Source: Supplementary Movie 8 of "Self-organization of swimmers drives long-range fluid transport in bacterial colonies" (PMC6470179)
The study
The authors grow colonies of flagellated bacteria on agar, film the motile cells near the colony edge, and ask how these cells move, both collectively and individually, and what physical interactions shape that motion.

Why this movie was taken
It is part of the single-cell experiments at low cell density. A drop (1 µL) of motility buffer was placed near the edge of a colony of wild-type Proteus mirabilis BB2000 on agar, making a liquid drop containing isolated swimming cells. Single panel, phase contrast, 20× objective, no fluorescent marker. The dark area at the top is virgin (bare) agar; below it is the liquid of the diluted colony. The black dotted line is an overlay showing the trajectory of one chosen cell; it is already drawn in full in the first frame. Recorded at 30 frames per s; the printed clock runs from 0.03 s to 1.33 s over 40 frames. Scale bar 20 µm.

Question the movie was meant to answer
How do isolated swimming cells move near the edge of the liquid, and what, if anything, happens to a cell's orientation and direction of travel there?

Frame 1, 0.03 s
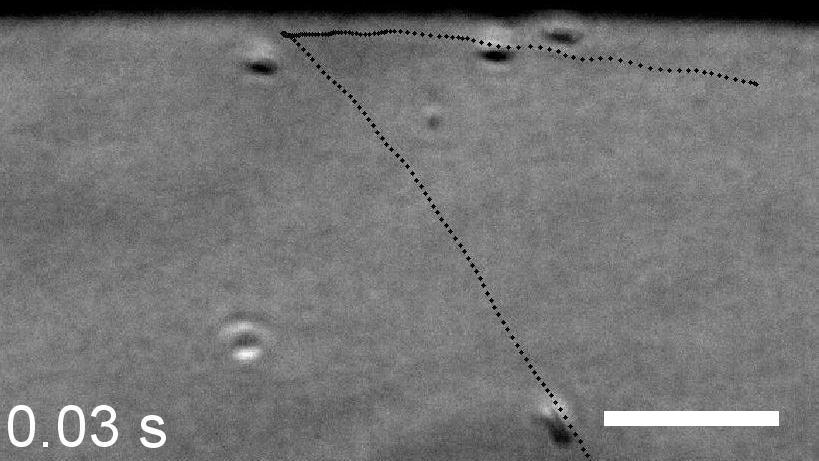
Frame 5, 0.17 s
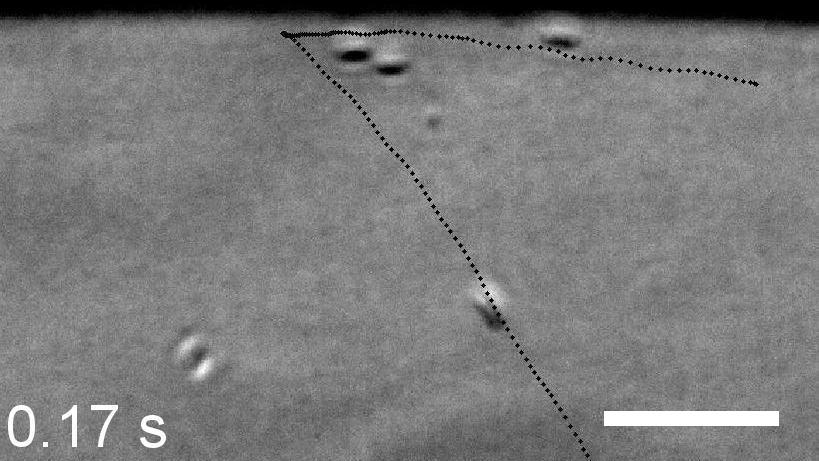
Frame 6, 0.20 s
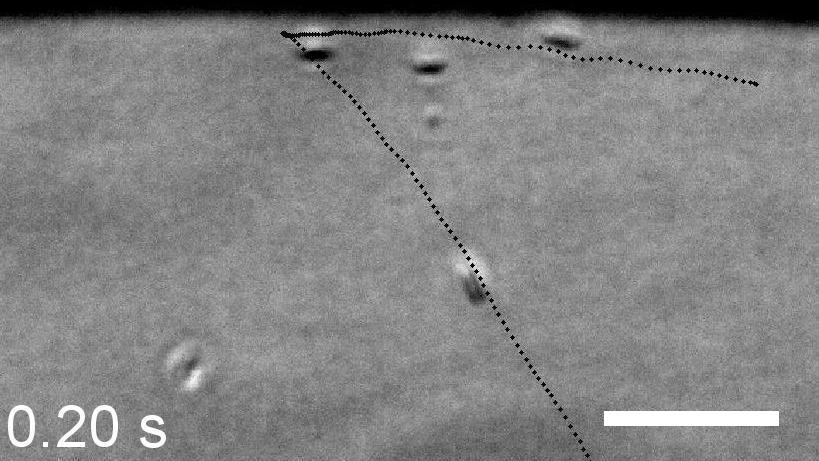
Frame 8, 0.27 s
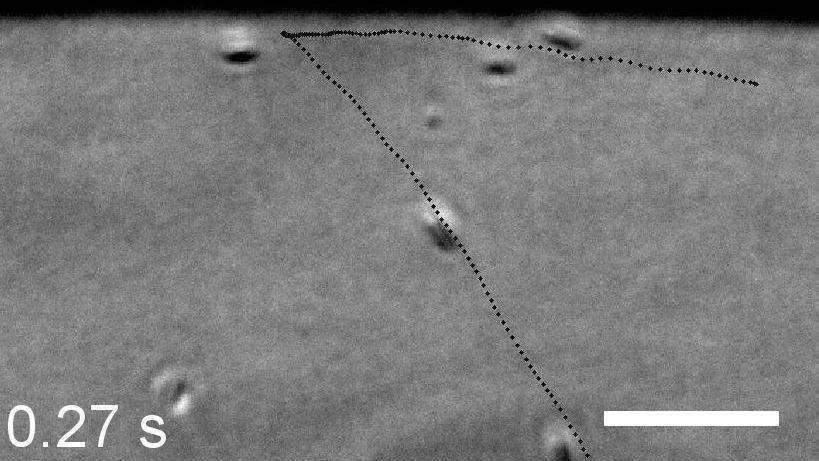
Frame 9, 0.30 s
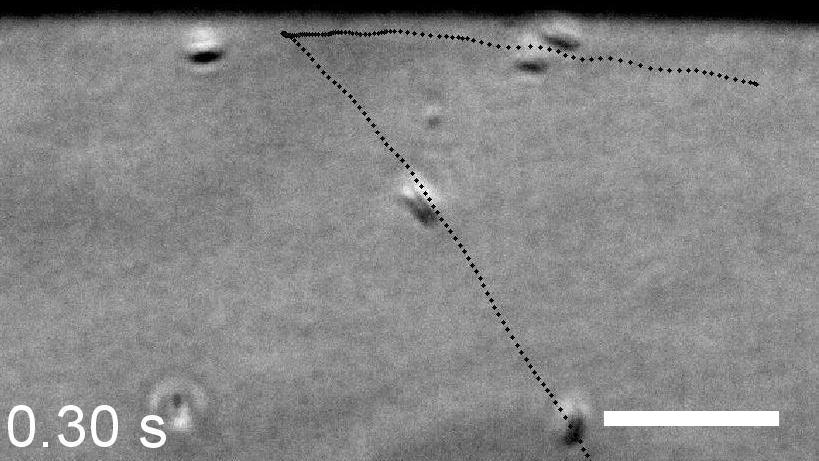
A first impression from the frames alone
A bulk cell's phase-contrast look predicts which way its path curves: bright or out-of-focus cells bend counterclockwise, dark sharp cells clockwise. Seen in frames, as displayed: the ring-like cell loops counterclockwise. The small bright cell first travels away from its entry side and slightly rimward, then level, then slightly inward, which is a weak counterclockwise bend. The long bright cell first slants inward and then levels off, also counterclockwise. The two dark, sharp bulk cells both bend clockwise. By eye that is five of five, including two bright cells the notes did not use for this. Established knowledge: the sense of a flagellated cell's circling reverses between a no-slip wall and a slippery or free surface. Inference: the film holds two populations, one following the agar and one the air-liquid surface, and contrast works as an accidental depth label. A thin film at a colony edge would then be two stacked traffic layers with opposite chirality.

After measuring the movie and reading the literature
Cell brightness does not reliably predict turning direction
In a 1.3-second film of bacteria in a thin drop, three of three bright or ring-like cells turned left as displayed but only two of four dark-type cells turned right, and only two of the seven cells turned more than ordinary wandering could explain, so a cell's look cannot yet be used to tell which surface it follows.

The tests the claim most needs cannot be run here: no file gives cell heights or the state of the air surface, and none of the three other movies opened could test it. What can be tested goes partly against it.

The claim is that a free cell's optical look predicts its turning direction. Of seven tracked cells, five fit the rule: three of three bright cells turn counterclockwise, but only two of four dark-type cells turn clockwise. The two that fail were left out by the reader: the authors' own traced cell before impact, and a dark cell from the right that comes close to the rim. By chance all bright cells would agree 29% of the time among seven, against 10% among the chosen five.

Only two turns are strong. The ring-like cell circles counterclockwise about one and a half times at 5 µm radius, and the rimward dark cell turns clockwise by 44 degrees. With an assumed, ordinary rate of wandering, four other bends lie within about one standard deviation; the small bright cell is borderline at 1.8, and could reach 3.1 if wandering is slower. The long bright cell's bend does not survive splitting its track. The oblique cell bends only early on.

The optical groups are visible and separate. The ring cell's shading is upside down compared with dark-type cells, and it overlaps a passing cell without visible deflection. Both suit different heights, which is inference. The label is impure: within the dark type, look changes with heading, and the long bright cell changes look as it swims.

The mechanism is untested and has a geometric fault. The published rule, clockwise at a solid wall and counterclockwise at a slippery surface, is stated from the liquid side (the viewing side is my reading). The paper reports senses from above. From there both agar and a slippery air surface would give clockwise paths. A counterclockwise top layer would need a surface that resists flow. The ring cell may instead be tilted or partly held: it is about half as fast as the others or less.

The paper's Fig. 3 and Supplementary Fig. 4 concern edge collisions and height above agar only. In a reply the authors say friction of a body on agar would turn a cell counterclockwise, another untested route. Handedness set by surface slip, with both senses at an air surface, is published. What is left is one unremarked counterclockwise circler. Height-calibrated tracking of many free cells would settle the rest.

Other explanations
1. Two layers of opposite handedness because the air surface resists flow. For: 3 of 3 bright cells CCW; reversed shading in the ring cell; surfactant at the top of a Serratia swarm is published. Against: n=3, one clear; radii 4.9 µm against about 52 and 110 µm; no height or interface measurement. About 12%.
2. The ring cell alone is special (tilted, damaged or partly held). For: about 34 µm/s against 75-108 µm/s, very tight radius, ring halo. Against: it travels round its circle rather than spinning in place. Compatible with the best reading; about 60% for that cell. Its direction may also come from contact: the authors' reply says body-substrate friction would rotate a cell CCW. Untested here.
3. Reader's version, a slip air surface giving the opposite displayed sense. Against: the viewing-side argument. About 3%.
4. Background flow. For: small drop, moving neighbours. Against: the rimward dark and small bright cells bend oppositely near the same place, though about 20 frames apart and travelling oppositely. Flow was not measured. About 5-10%.
5. Tracking, drift or display artefact. Against: signs survive trimming, no drift, the ring is directly visible. Unlikely for the two strong turns.

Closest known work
Nearest, PMC5822344 (passages opened): E. coli at an air-liquid interface circle mostly CCW, 14% CW, attributed to adsorbed molecules altering slip. Same: both senses at an interface, set by slip. Differs: known interface, no phase-contrast label, viewed through the coverslip.
PMC4438609 (passages opened): simulation; handedness passes from CW through straight (about 40 nm slip) to CCW. Differs: one surface.
PMC6202419 (passages opened): Serratia swarm tracked in depth by defocus; cells avoid the surfactant-coated top and turn more near both boundaries. Differs: dense and thick, no signed handedness in the passages read.
PMC6470179 is the source paper. Other searches gave no closer openly available test. Left as new: only that one ring-like P. mirabilis cell circled CCW in a diluted colony film, unremarked in the passages read.

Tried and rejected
Automatic ring-cell tracking swapped to the oblique cell at frame 27 and was redone with hand-placed guides. Whole-track quadratic fits are meaningless for the ring cell, so heading and circle fits were used. Half-track fits do not reproduce every full-track sign: the long bright cell's halves are -0.012±0.015 and -0.004±0.003, and the traced cell's are +0.002±0.004 and -0.001±0.002, so their weak bends are not robust. A sharpness score (Laplacian, 1.66-2.5) did not separate the groups. The shading script crashed once and was rerun. My earlier wording that wander explains the weak bends was untested; a check supports it for four cells and leaves the small bright cell borderline.

